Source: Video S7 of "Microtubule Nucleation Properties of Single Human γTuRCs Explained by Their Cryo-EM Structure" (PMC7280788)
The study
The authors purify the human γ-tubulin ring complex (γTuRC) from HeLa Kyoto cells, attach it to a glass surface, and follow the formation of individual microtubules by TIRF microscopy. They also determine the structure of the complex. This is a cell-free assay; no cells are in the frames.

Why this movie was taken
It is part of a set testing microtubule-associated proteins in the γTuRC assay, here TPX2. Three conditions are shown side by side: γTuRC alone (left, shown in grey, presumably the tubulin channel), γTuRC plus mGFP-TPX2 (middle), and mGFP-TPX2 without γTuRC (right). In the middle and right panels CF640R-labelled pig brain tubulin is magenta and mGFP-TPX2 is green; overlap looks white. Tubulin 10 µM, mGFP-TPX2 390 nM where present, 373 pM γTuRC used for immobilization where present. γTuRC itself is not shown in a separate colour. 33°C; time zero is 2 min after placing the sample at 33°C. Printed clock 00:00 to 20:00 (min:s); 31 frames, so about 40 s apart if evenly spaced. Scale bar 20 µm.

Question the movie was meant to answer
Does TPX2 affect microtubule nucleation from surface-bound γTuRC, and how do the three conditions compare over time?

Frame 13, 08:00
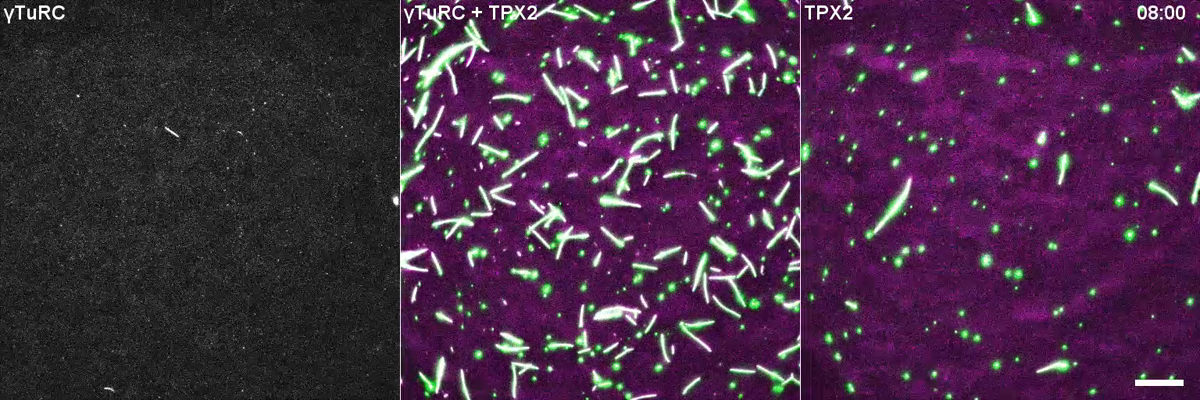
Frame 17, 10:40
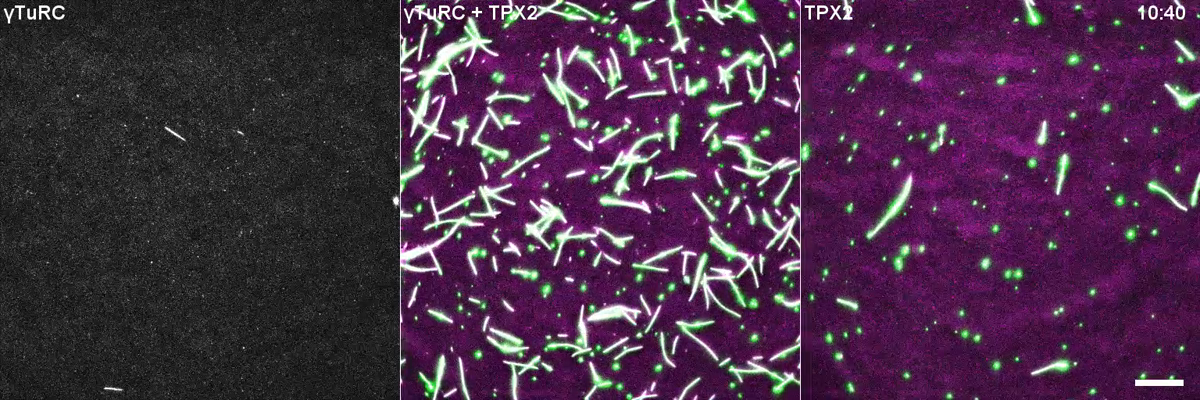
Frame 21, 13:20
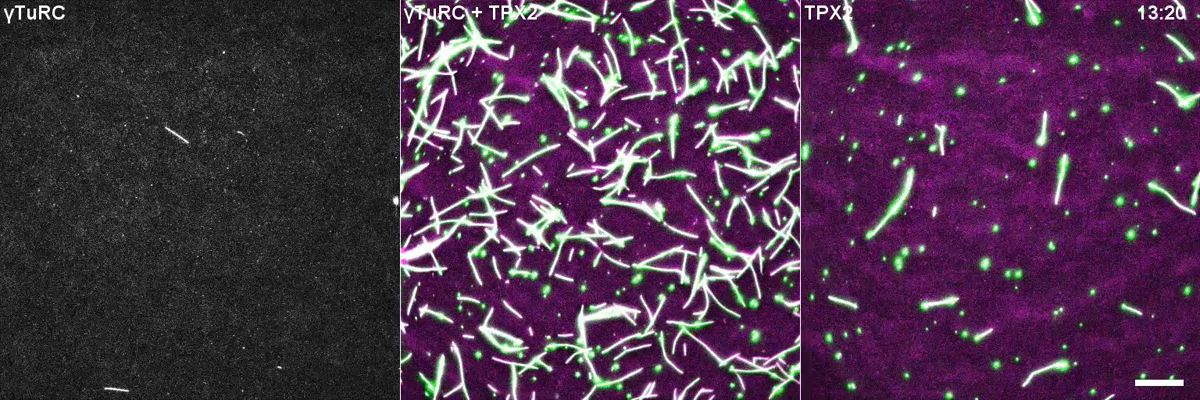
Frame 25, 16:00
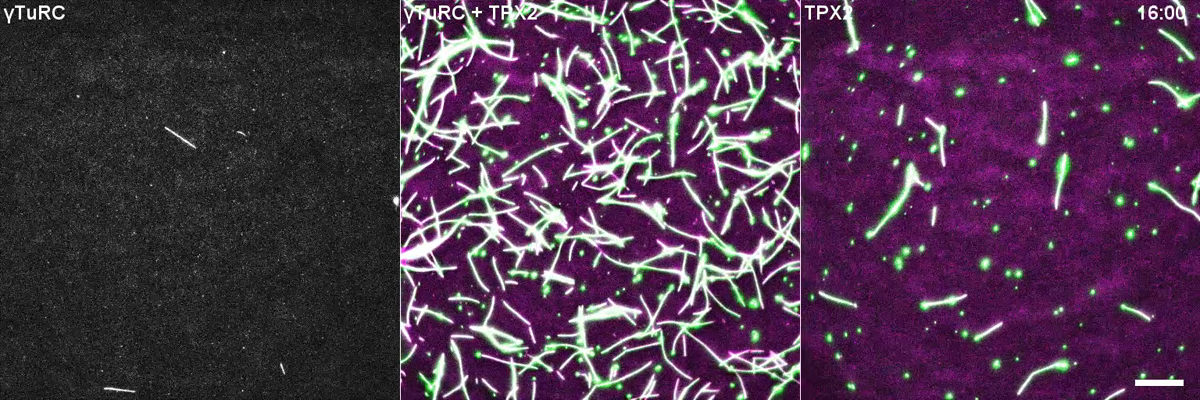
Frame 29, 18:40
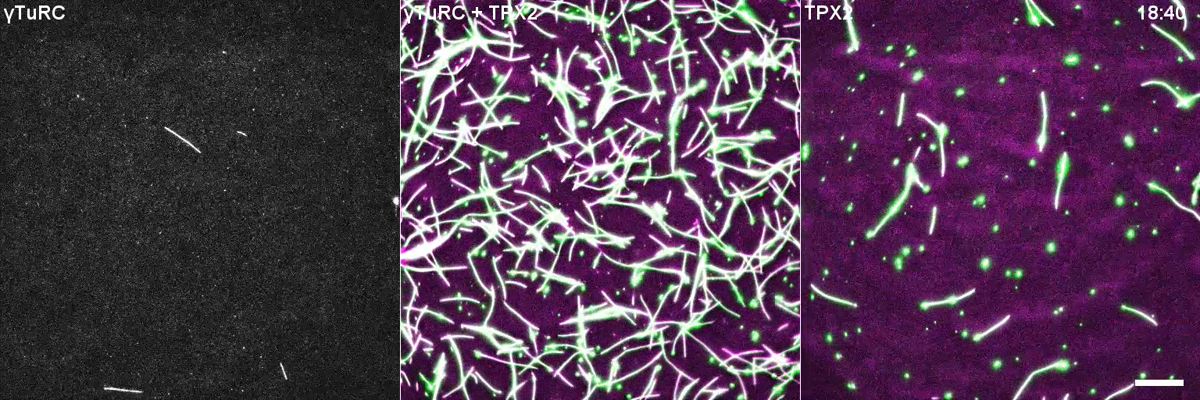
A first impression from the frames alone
Late microtubules are poor in TPX2, and simple depletion by the visible lattice may not explain it. Rods born in the first seven minutes look TPX2-coated once visible. From about 08:00, many new rods are tubulin-rich and gain TPX2 slowly or hardly at all. The notes explain this by lattice using up free TPX2. A rough estimate questions that. A 13-protofilament lattice holds about 1,600 tubulin dimers per µm. A few hundred filaments of 10-20 µm over this field hold about 10^7 dimers. If the chamber is some tens of µm deep (not stated; my assumption), 390 nM TPX2 supplies about 10^8 or more molecules above the field. Visible single microtubules would then use only a small share, though thick bundles raise it. Other sinks are possible: TPX2 condensates, polymer in solution, or adsorption to glass. The TPX2 on late rods may also be limited by slow or cooperative binding. TPX2 alone still makes coated rods late, so the effect seems linked to the polymer-rich condition.

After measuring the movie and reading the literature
Later-grown microtubules carry somewhat less TPX2
In one cell-free movie of microtubules growing from surface-bound γTuRC with fluorescent TPX2, microtubule stretches built later showed a modestly lower TPX2-to-tubulin signal than stretches built early, compared at equal age, in 27 of 36 small areas of the field; the cause is untested.

The causal question comes first: this movie cannot test it. It has no fresh-TPX2 exchange, no raw intensities, no reliable free-TPX2 reading and no TPX2 replicate.

TPX2 coats microtubules and helps γTuRC start them. The first reader saw late microtubules poor in TPX2 and doubted depletion by visible polymer. A modest trend is present. I dated each stretch of lattice by its first frame and compared early with late at equal age inside the same small tile. The later TPX2/tubulin ratio was lower in 31 of 37 tiles at age two frames, 27 of 36 at four and 23 of 31 at eight. Pooled, it falls from 1.31 to 1.16. Tubulin is equal in pooled medians, but was also somewhat lower in most tiles. The chTOG ratio does not decline.

The trend is graded, with no switch at 08:00. It follows late lattice rather than late microtubules: new rods and elongating ends agreed in 9 of 9 comparisons. Late lattice does gain TPX2. Strikingly magenta lattice is common only at lower right, where old filaments are well coated; this patch is unexplained.

I looked for lasting retention and could not establish it. On early pixels the ratio holds at 1.34-1.36, but TPX2 signal falls 189 to 167 as tubulin falls 141 to 119. The second cohort partly catches up, 1.21 to 1.29. Published bleaching recovery also argues against permanent binding.

The reader's sum holds for single visible filaments: about 5,100 µm offers about as many sites as TPX2 in 1.2 µm of solution. Depth, bundles, condensates and solution polymer are unknown. I favour a falling local supply with slow loading, at 45%. The strongest rival is a changing mixture: Fig S4 shows microtubules born from TPX2 accumulations flattening with time while γTuRC-born ones keep rising. I did not sort filaments by origin.

The link to polymer is partial. TPX2-only filaments also drift, 1.35 to 1.23, on few tiles, ending slightly above the γTuRC panel's 1.16.

Fig 4 and Fig S4 count microtubules, rates, speeds and origins, not TPX2 per microtubule over time. Slow TPX2 deposition giving richer older lattice is known from egg extract. What remains new is a small equal-age deficit in one purified-protein movie, a new case of a known kind.

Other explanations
1) Changing mixture of microtubules (about 22%). For: Fig S4A at 390 nM shows TPX2-nucleated microtubules present from time zero and flattening after about 10 min, while γTuRC-nucleated ones rise steadily; Fig S4B shows γTuRC-born rods starting tubulin-coloured beside brighter TPX2-born ones. Ratio is weakly higher near condensates (rho -0.09 to -0.26). Against: within-tile decline on thin lattice, and equal elongation/new-rod ratios. I did not sort lattice by origin; two-filament bundles are not excluded.

2) Reversible depletion by visible lattice (about 13%). For: absolute TPX2 signal on early lattice does fall under strict selection, 189 to 167. Against: tubulin falls in step (141 to 119), so ratio does not; arithmetic above.

3) Slow, age-dependent binding alone (about 10%). For: loading with age, partial catch-up, published slow deposition. Against: equal-age deficit.

4) Display, codec, crowding or TIRF height (about 5%). For: saturation, flanking haze, and M lower in the later group in 25 of 36 tiles. Against: chTOG control, and M equal in pooled medians.

5) Lattice state or a bleached soluble mGFP pool (about 5%): not measurable here. TPX2-only G contrast is nearly flat (191 to 187).

Specificity to the polymer-rich panel is only partial: at age 4, f23-27, 1.16 (1.14-1.20) against 1.23 (1.20-1.27) in TPX2-only, intervals touching. TPX2-only itself goes 1.35, 1.26, 1.23 with 6-11 tiles, and had too few tiles for the paired test.

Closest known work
Nearest: PMC6519983 (opened). In Xenopus extract TPX2 binds lattice slowly (0.4 molecules/µm/s), leaving plus ends nearly bare and older lattice richer. Same: loading depends on lattice age. Left as new: a modest deficit on later-formed lattice at equal age, in a purified system.

PMC6959270 (opened): TPX2-tubulin condensation on microtubules; bound TPX2 recovers after bleaching and keeps accumulating. This speaks against permanent retention; no early/late comparison in the passages read.

PMC5679754 (opened): TPX2 binding and extended lattice; gives a lattice-state rival, no time course.

PMC10284871: search result only, not opened. Roostalu et al. 2015 was not found and not read.

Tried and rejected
My earlier claim that early lattice keeps its TPX2 and late lattice never catches up: withdrawn after same-pixel tracking. In that tracking, tiles gaining ratio with age were 9 of 12 (f3-7), 24 of 30 (f8-12), 25 of 39 (f13-17) and 22 of 40 (f18-22), so later gains are weak. Isolated condensates: 1 usable, no conclusion. Within-object comparison: 3 objects, p=0.75. TPX2-only births: n=16, rho 0.27, p=0.32. Background as free TPX2: compromised by rolling-ball. Polymer cover does not predict poor lattice: poorest tile has 0.19.

